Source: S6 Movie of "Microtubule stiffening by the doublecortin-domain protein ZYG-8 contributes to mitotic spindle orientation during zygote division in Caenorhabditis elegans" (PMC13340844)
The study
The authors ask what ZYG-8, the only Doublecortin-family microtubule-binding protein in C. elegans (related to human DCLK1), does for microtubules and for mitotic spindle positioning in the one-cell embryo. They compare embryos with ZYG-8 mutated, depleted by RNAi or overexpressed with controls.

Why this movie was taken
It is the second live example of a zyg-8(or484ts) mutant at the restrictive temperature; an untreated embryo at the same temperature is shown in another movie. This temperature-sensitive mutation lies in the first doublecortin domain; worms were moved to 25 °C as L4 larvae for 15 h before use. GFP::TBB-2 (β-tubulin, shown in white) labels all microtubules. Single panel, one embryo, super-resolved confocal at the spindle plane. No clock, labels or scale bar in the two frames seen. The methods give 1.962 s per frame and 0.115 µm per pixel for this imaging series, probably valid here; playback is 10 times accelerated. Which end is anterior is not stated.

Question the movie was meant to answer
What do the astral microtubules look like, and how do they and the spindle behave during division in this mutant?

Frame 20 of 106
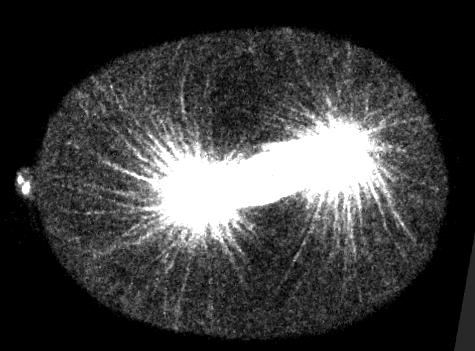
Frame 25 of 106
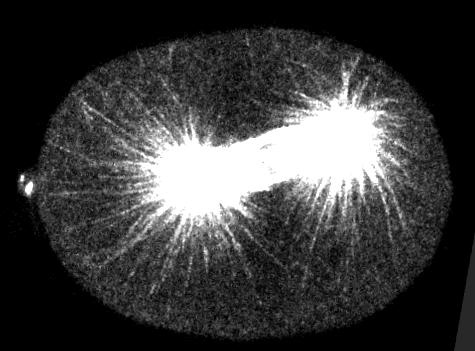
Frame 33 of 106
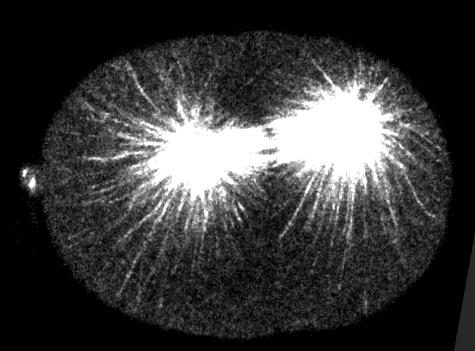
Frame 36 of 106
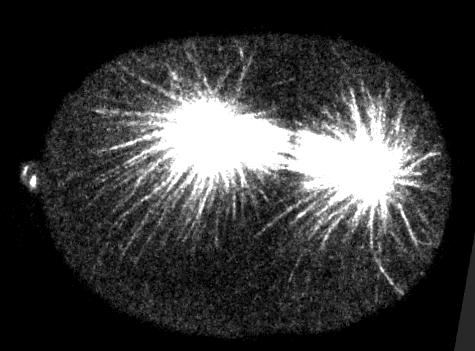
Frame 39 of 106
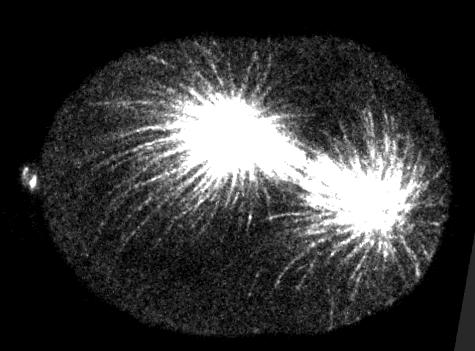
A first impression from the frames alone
Rocking is slow, very wide and grows before it dies. The spindle tilts about 17° one way, about 30° the other, then about 36° back, with opposite peaks roughly 35-39 s apart at the stated frame rate. The earlier comparison put the control at about 22 s per cycle over about 10°. In the usual picture, cortical dynein pulls, load-dependent detachment and a centring spring set the amplitude and period. A softer spring from flexible microtubules would let the spindle travel farther and return more slowly. Longer motor attachment, or a higher number of pullers, could do the same. Amplitude and period increase together, which points to weaker restoring stiffness or longer attachment more than simply to weaker pulling.

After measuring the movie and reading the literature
Mutant spindle rocks wider with longer cycles
In two of two worm embryos lacking working ZYG-8 protein, the dividing spindle swings at least twice as far as in three controls and takes about three times as long per swing; the paper already reports the wide swings and the weak-centring explanation, but its plotted frequencies for this mutant appear to be its amplitude values plotted again.

The wide, long-period rocking is real. In S6 the spindle tilts about +16, -31, +35 and -16°, with opposite peaks 35-39 s apart; a second estimate agrees within about 1.5°. 'Grows before it dies' rests on three half-swings in this one mutant, and the posterior pole is out of focus around frames 70-78, after the largest peaks.

It repeats in 2 of 2 mutants: S5 swings 54° in 31 s, then needs more than a minute to return. One zyg-8(RNAi) embryo is intermediate (36°, 18 s). In 3 of 3 controls swings are 8-22° and half-periods about 8-12 s. The first reader's 10° control was unusually quiet; wild type elsewhere swings 26.8 ± 11.7°.

'Slow' needs correction. Peak posterior-pole speed is 0.80 and 0.63 µm/s in the mutants and 0.43-0.67 in controls; both mutants exceed the only temperature-matched control. The cycle is longer because the path is longer, with some extra waiting at the turns: 5 of 5 posterior-pole turns exceed the sine value, but 1 of 4 tilt turns does not and the RNAi embryo shows no excess. Within S6, period does not follow amplitude.

The cause is not tested by these movies. A weaker centring spring is best supported and is the authors' own explanation: centring corner frequency collapses in the mutant, fixed mutant microtubules are more curved, and pulling events change little in RNAi. Cortical events were not measured in the mutant, and a model shows that lower stiffness or more pullers can both enlarge and lengthen oscillation. Longer attachment or stronger pulling therefore remains open.

The core finding is in the source paper, which plots the wide amplitude and lower anterior frequency. It states that posterior frequency is unchanged, near 41 mHz, while S5 and S6 give 16 and 14 mHz. The same tracking gives 27.9 mHz for the RNAi movie, close to the paper's RNAi mean. The discrepancy may come from the figure: 21 of 21 posterior and 19 of 21 anterior mutant points in the frequency panel match those in the amplitude panel, after axis scaling, to about a pixel; untreated posterior points do not. I infer that amplitudes were plotted as frequencies. If so, the mutant frequencies at both poles need re-plotting. Coordinates were read by eye, the movies show two embryos with another label, and the raw data and S3 Fig were not available.

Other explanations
1. Longer motor attachment or more engaged pullers. For: can raise amplitude and period; pole speed exceeds S7 in 2 of 2 mutants; pulling lifetime rises significantly, though slightly, in RNAi. Against: pulling density falls in RNAi, and the authors argue active pullers are limiting; speeds lie near S9 and S11. Untested in the mutant. Likelihood 0.17 as main cause; may contribute.

2. Pole held near the cortex by geometry once pushing is weak. For: 5 of 5 posterior-pole turns wait longer than a sine; S5's 65 s return; the authors' Fig 8 account of failed recentring. Against: excess is modest in S6, 1 of 4 tilt turns does not show it, RNAi does not show it. Compatible with weak centring. Likelihood that it adds much to the period: 0.35.

3. Microtubule growth or nucleation. Against: partial zyg-9(RNAi) and spd-2(RNAi) do not reproduce it. Likelihood 0.1.

4. Timing error. Fig 5 time stamps (S5, S7) are multiples of 1.962 s, and S8 at 1.989 s gives 27.9 mHz, near the paper's RNAi mean of about 28. S6 has no clock of its own. Threefold error: 0.03.

5. Projection, focus or tracking. Estimates agree within about 1.5°; 0.03 for the main swings.

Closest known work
PMC13340844 (source; opened), nearest: same mutant, wide rocking, weak-centring explanation. Left as new: the long period at the posterior pole in 2 of 2 movies, the Fig 1C-1D match, and pole speed and waiting time, which I did not find reported.

PMC11297845 (opened): model in which lower stiffness lengthens amplitude and slow-phase time together, as 1/K. Differs: no zyg-8, no cell boundary, near-linear phases with rapid reversals, and more pullers give a similar change.

PMC13277819 (opened): wild-type C. elegans 26.8 ± 11.7°, 56.8 ± 7.1 mHz; larger amplitude after let-99(RNAi). Different genes; outside control range.

PMC2924899, PMC10690225, PMC11398696: seen in search only, not opened.

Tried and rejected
Splices, saturation and focus loss do not explain the main swings; frame-interval error is unlikely. Rejected: period following amplitude cycle by cycle (S6 half-periods 35-39 s); slow motion (pole speed is not below controls); 10° as a typical control. Weakened on recheck: 'long stays near the cortex' as the main source of the long period, because raw dwell times mostly scale with period; and 'unchanged speed', because the matched control is slower. S3 Fig could not be opened; the review letter was unreadable. Searches found no separate report of this mutant's rocking period.

